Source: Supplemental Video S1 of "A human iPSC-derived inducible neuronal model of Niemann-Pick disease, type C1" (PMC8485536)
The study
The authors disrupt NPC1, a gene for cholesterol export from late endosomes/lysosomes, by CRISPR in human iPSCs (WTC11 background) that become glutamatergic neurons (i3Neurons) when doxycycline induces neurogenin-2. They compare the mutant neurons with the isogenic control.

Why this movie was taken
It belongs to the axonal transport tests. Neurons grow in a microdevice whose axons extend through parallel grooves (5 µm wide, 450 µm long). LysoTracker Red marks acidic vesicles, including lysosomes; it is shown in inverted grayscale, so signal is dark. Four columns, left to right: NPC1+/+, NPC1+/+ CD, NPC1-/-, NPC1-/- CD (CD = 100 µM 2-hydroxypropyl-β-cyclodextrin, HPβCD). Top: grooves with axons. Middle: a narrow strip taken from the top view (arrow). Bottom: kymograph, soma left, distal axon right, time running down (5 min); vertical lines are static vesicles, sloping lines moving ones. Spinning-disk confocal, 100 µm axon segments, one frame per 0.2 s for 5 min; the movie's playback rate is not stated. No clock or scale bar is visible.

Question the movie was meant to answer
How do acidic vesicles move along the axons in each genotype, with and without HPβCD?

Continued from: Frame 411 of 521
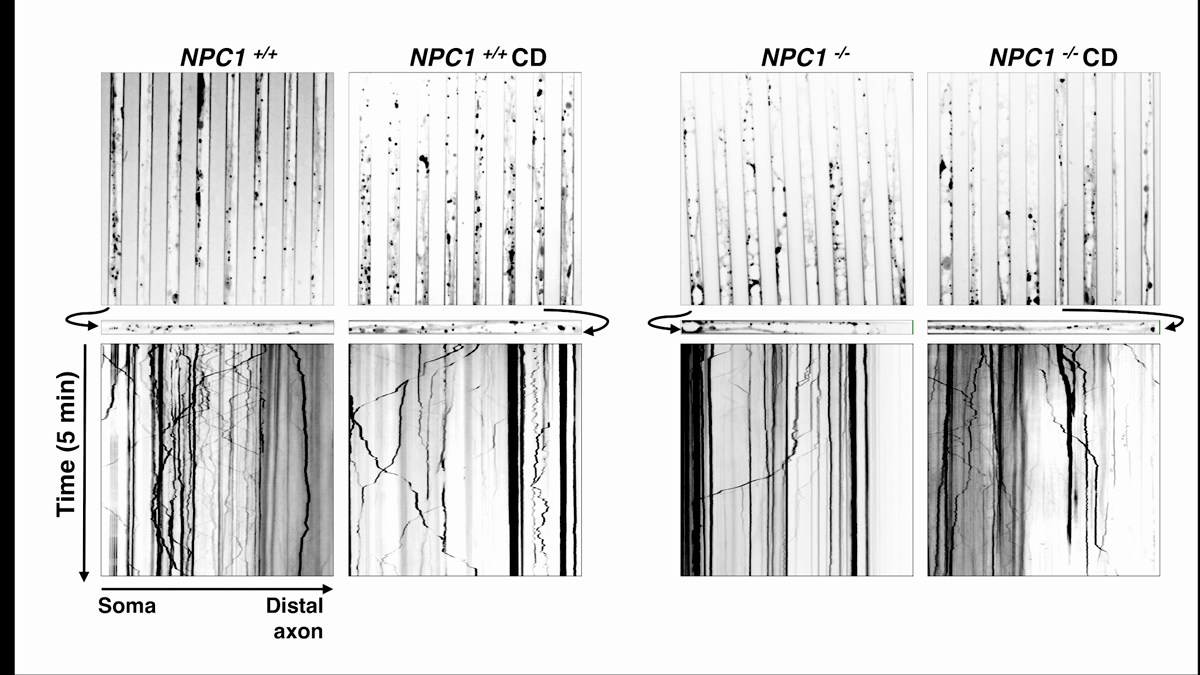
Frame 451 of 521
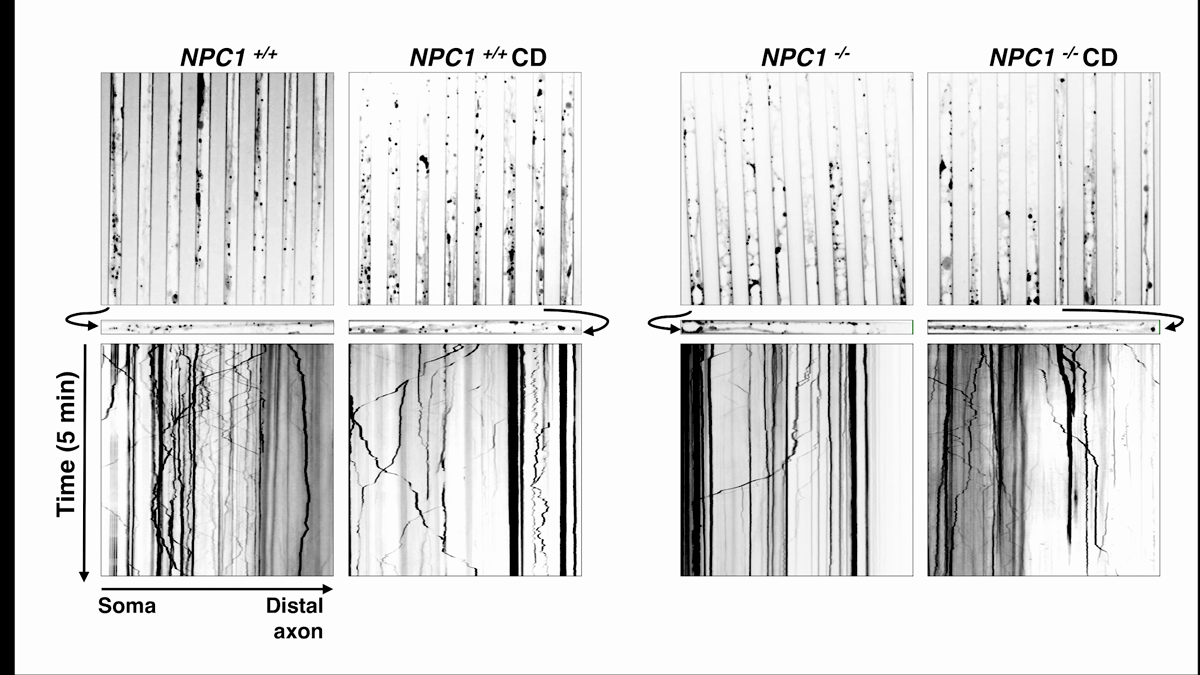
Healthy and treated-mutant vesicles are still moving as the recording reaches its end, while the untreated mutant axons remain nearly arrested. This last stretch covers roughly 276–300 s; the final image is then held, so the stillness at the very end is not biological.

In the untreated control, a dense vesicle near the somal side continues a few micrometres distally. The treated control's dense vesicle makes another distal leg of about 10 µm and then parks, at roughly 0.7 µm/s while moving. Pauses between such legs explain its low overall speed.

The treated mutant's stepper continues outward by about 3–4 µm after its restart. The large parked puncta behind it stay clearly labelled, dimming only modestly, so they have not lost their acidity in any obvious way; bleaching or a small focus change is enough to explain the dimming. HPβCD-treated mutant cargo can thus stop and restart, as control cargo does, but it still moves in short, slow legs here.

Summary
Axonal motors carry acidic late endosomes and lysosomes along microtubules; kinesins generally pull distally and dynein pulls toward the soma. NPC1 exports cholesterol from these organelles. Matching the moving strips to their kymographs shows that the five minutes run from about frame 17 to frame 447; the images before and after are held still.

In both controls, large clusters stayed parked while smaller vesicles ran, paused and reversed throughout. Runs in the untreated control were mostly distal, and a few went somaward. In the treated control strip, one vesicle went somaward almost to the edge of the segment by about 80 s. A dense vesicle then moved from there about 54 µm distally between about 90 and 290 s, averaging 0.27 µm/s with pauses.

In the untreated mutant, nearly every vesicle stayed still. One stepped somaward in the first 55 s, paused, left at about 135 s, and ran about 35 µm between 158 and 198 s, near 1 µm/s. Near-complete arrest followed.

In the treated mutant, a dense vesicle crept distally and parked. A fainter one stepped outward until about 157 s, stalled, and restarted at about 258 s. Other vesicles ran in both directions, including a faint one that travelled more than 50 µm somaward at roughly 0.6 µm/s.

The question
Largely answered for these fields, without statistics. Across all eight grooves per condition, directed stretches lasting at least 15 s at 0.3 µm/s or more numbered over 100 in the untreated control (about half in one busy groove), 54 in the treated control, 9 in the untreated mutant and 36 in the treated mutant. Thick traces can be counted twice, so these are stretches and not vesicles. Of the nine mutant stretches, eight lay in the groove chosen for the kymograph, so that strip understates the arrest elsewhere. Treated mutant axons moved cargo in both directions (19 distal, 17 somaward stretches), which suggests partial recovery, although 22 of the 36 lay in the kymographed groove. A review reports that, in an iPSC-derived neuronal model of the disease, both transport directions were impaired and HPβCD could rescue axonal transport (PMC10874755). Single fields here cannot establish the size of the effect.

Frames 237–295 show the mutant run, and frames 353–411 the treated mutant's restart.

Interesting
1. The mutant vesicle's run was fast, crossed parked puncta and began after a fainter vesicle reached it. NPC1 loss may reduce how often runs start, rather than motor speed or track access. High cholesterol favours dynein recruitment in other cells (PMC4906411), so a simple loss of dynein recruitment through that pathway is not an obvious cause. Low to moderate confidence, from one vesicle. Test: measure run frequency, speed and pauses across many sparsely labelled single axons, and induce dynein or kinesin recruitment to parked lysosomes.

2. Directed stretches in the untreated control were mostly distal (about 4 to 1), but those in the treated control were mostly somaward (41 against 13). HPβCD might shift direction in healthy axons, or different grooves may simply differ. Low confidence, from one field each. Test: image the same axons before and after HPβCD.

3. The treated control's distal vesicle zigzagged with little net progress, which could reflect alternating motors or jostling within a tether. Moderate confidence in the motion, low in its cause. Test: track it with labelled microtubules and ER, then acutely inhibit dynein or disrupt lysosome–ER contacts.

